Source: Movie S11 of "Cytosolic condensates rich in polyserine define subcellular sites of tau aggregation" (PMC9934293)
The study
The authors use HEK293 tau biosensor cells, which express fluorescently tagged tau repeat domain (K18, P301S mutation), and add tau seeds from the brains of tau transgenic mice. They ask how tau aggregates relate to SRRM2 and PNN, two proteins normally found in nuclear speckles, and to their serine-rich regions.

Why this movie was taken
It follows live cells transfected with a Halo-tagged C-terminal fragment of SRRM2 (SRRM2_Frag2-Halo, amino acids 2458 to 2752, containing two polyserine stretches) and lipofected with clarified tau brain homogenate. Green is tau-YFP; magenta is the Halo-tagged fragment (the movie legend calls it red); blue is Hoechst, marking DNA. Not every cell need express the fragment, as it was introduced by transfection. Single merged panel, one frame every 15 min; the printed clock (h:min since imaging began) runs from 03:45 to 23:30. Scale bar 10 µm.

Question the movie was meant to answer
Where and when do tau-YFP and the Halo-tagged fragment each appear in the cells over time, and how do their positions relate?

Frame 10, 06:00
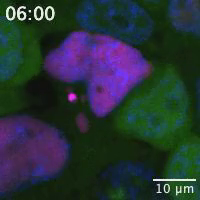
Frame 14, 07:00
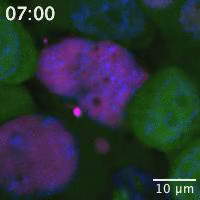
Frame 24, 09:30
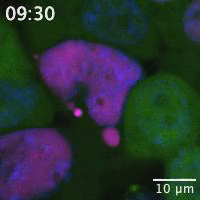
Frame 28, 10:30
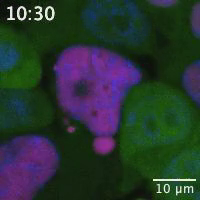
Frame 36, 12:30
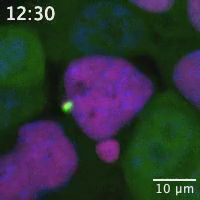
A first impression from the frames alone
Fragment focus stays tau-poor for hours, then converts into a tau inclusion within about an hour. The focus is bright and almost pure fragment from 04:15 to at least 07:00. Tau there is doubtful until about 10:30, distinct by 11:00 and dominant by 12:30. A long lag followed by fast growth is what templated aggregation predicts once a rare nucleation or seed-capture event has happened. It suggests the assembly is permissive but waits for a seed or an internal change.

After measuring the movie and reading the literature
Protein clump waits hours before tau builds up
In one cell, a small clump of a serine-rich protein fragment stayed nearly free of tau for at least four hours and became a tau deposit after about six and a half, but the clump dimmed, probably by leaving the focal plane, just as tau first appeared, so what ended the wait cannot be seen.

What this movie cannot test comes first: seeds are unlabelled, only one plane is imaged, there is no seed-free control here, and there is one tracked focus. The cause of the wait is therefore untested.

What is seen, in 1 of 1 focus, is real. A compact cytoplasmic focus of the SRRM2 fragment carries little tau from 04:15 to 08:00. Its tau-to-fragment ratio is 0.08, like a fragment-only micronucleus (0.07-0.11) though above a focus in another cell (0.01-0.03). Integrated tau then rises from 757 at 10:30 to 3,728 at 11:30 and 10,149 at 12:30, and tau exceeds fragment from 12:15.

The first reader missed that during 10:15-11:00, as tau first becomes distinct, the fragment focus fades to about a third of its amplitude and then recovers. Nuclei do not fade or blur and spot width barely changes, so I infer that the focus left the imaged plane. A 42-serine focus in Movie S12 fades and recovers in the same way. Part of the apparent growth at 11:00-11:30 may be refocusing, because the ratio is flat then (0.71, 0.58, 0.70).

Seed capture is compatible with this, but so are slow ripening and a tau aggregate meeting the focus from another plane. For growth at the focus: no tau spot approaches within the plane, and tau and fragment centres agree to about 1 px in frames 30-32. Against: they separate by 3.4 px in frame 33, and in S12 tau starts about 3 µm beside the focus and joins later. A slight tau rise from 08:15 sits near codec noise. The host's diffuse tau dips as the inclusion grows but later recovers, so depletion is not shown.

A focus precedes tau in 5 of 5 other movies viewed, by about 2 h or more in 4 of 5, as read from stills. These are examples picked by the authors to show this.

Fig. 5D shows this very cell, tau-poor at 04:30 and 07:15 and with tau at 12:15, and the authors suggest an early step in growth. A 2025 follow-up with labelled seeds saw them lodge in related assemblies before tau grew there, which supports seed capture more directly than this movie can.

Verdict: a real observation, essentially visible in the source figure. New here are only the timing numbers and the dimming at onset; the mechanism is plausible and undecided.

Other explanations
1. A tau aggregate nucleated above or below the plane and met the focus between 10:15 and 11:45. About 20%. For: focus largely out of plane at onset; 3.4 px offset in frame 33; in S12 a green patch first appears beside the 42-serine focus (14 px, about 3.4 µm, frames 15-16) and joins it by frames 17-18; in S6 green appears beside a PNN speckle. Against: centres within about 1 px in frames 30-32. This is the first reader's own refuting condition and is not excluded.
2. Internal ripening: the assembly slowly accumulates tau or changes state until it nucleates. About 10%. For: early G/R rise; polyserine assemblies enrich tau monomer in vitro. Against: codec checkering, a split chosen afterwards, one track.
3. Real partial dissolution of the Halo focus accompanying conversion. About 5%. For: timing, and recovered R amplitude (151-182) stays below the earlier 215-269 until about 13:15. Against: near-constant width; S12 dims without tau onset.
4. Other or mixed causes, including display or channel artefact. About 5%. The same channel shows diffuse tau and the later inclusion, so a pure artefact is very unlikely.
Lag plus fast growth does not separate these.

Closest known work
Nearest: PMC9934293 (source; opened), same cell in Fig. 5D, same order of events, wait not quantified.
PMC12926022 (J Biol Chem 2025; opened): fluorescent seeds localise within SRRM2 and PNN mitotic granules and speckles, and tau then grows there; G3BP1-polyserine granules form before tau aggregation starts inside them; polyserine binds tau monomer and seeds and shortens the lag in vitro. Differs in using endogenous proteins or G3BP1 fusions; in the parts read I saw no focus-age versus onset statistic.
PMC10431715 (Sci Adv 2023; opened in part): alpha-synuclein condensates convert after added fibrils and are described as not spontaneously aggregating; same logic, different protein.
PMC6361590 (eLife 2019; search abstract only): lag-phase clusters and a nucleation barrier in cells.
Left as new: only the measured timing in one focus, the dimming at onset, and a doubtful early tau rise.

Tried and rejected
Whole-field defocus or bleaching as cause of the dimming: rejected. In-plane approaching tau spot: not found, while the same detector reads the inclusion at SNR 55. Dimming as a specific precursor of conversion: not supported, S12 dims and recovers without tau joining. Lasting depletion of the host's diffuse tau: dropped, because the level recovers to 32, possibly because bright surroundings enter the sampling ring. S6 tracking after frame 36 lost the focus and is not used; the frame 11 track point in the main movie is off-centre in a check (R 82). Lags in other movies come from stills, not tracks. No tool calls remained for further tests.

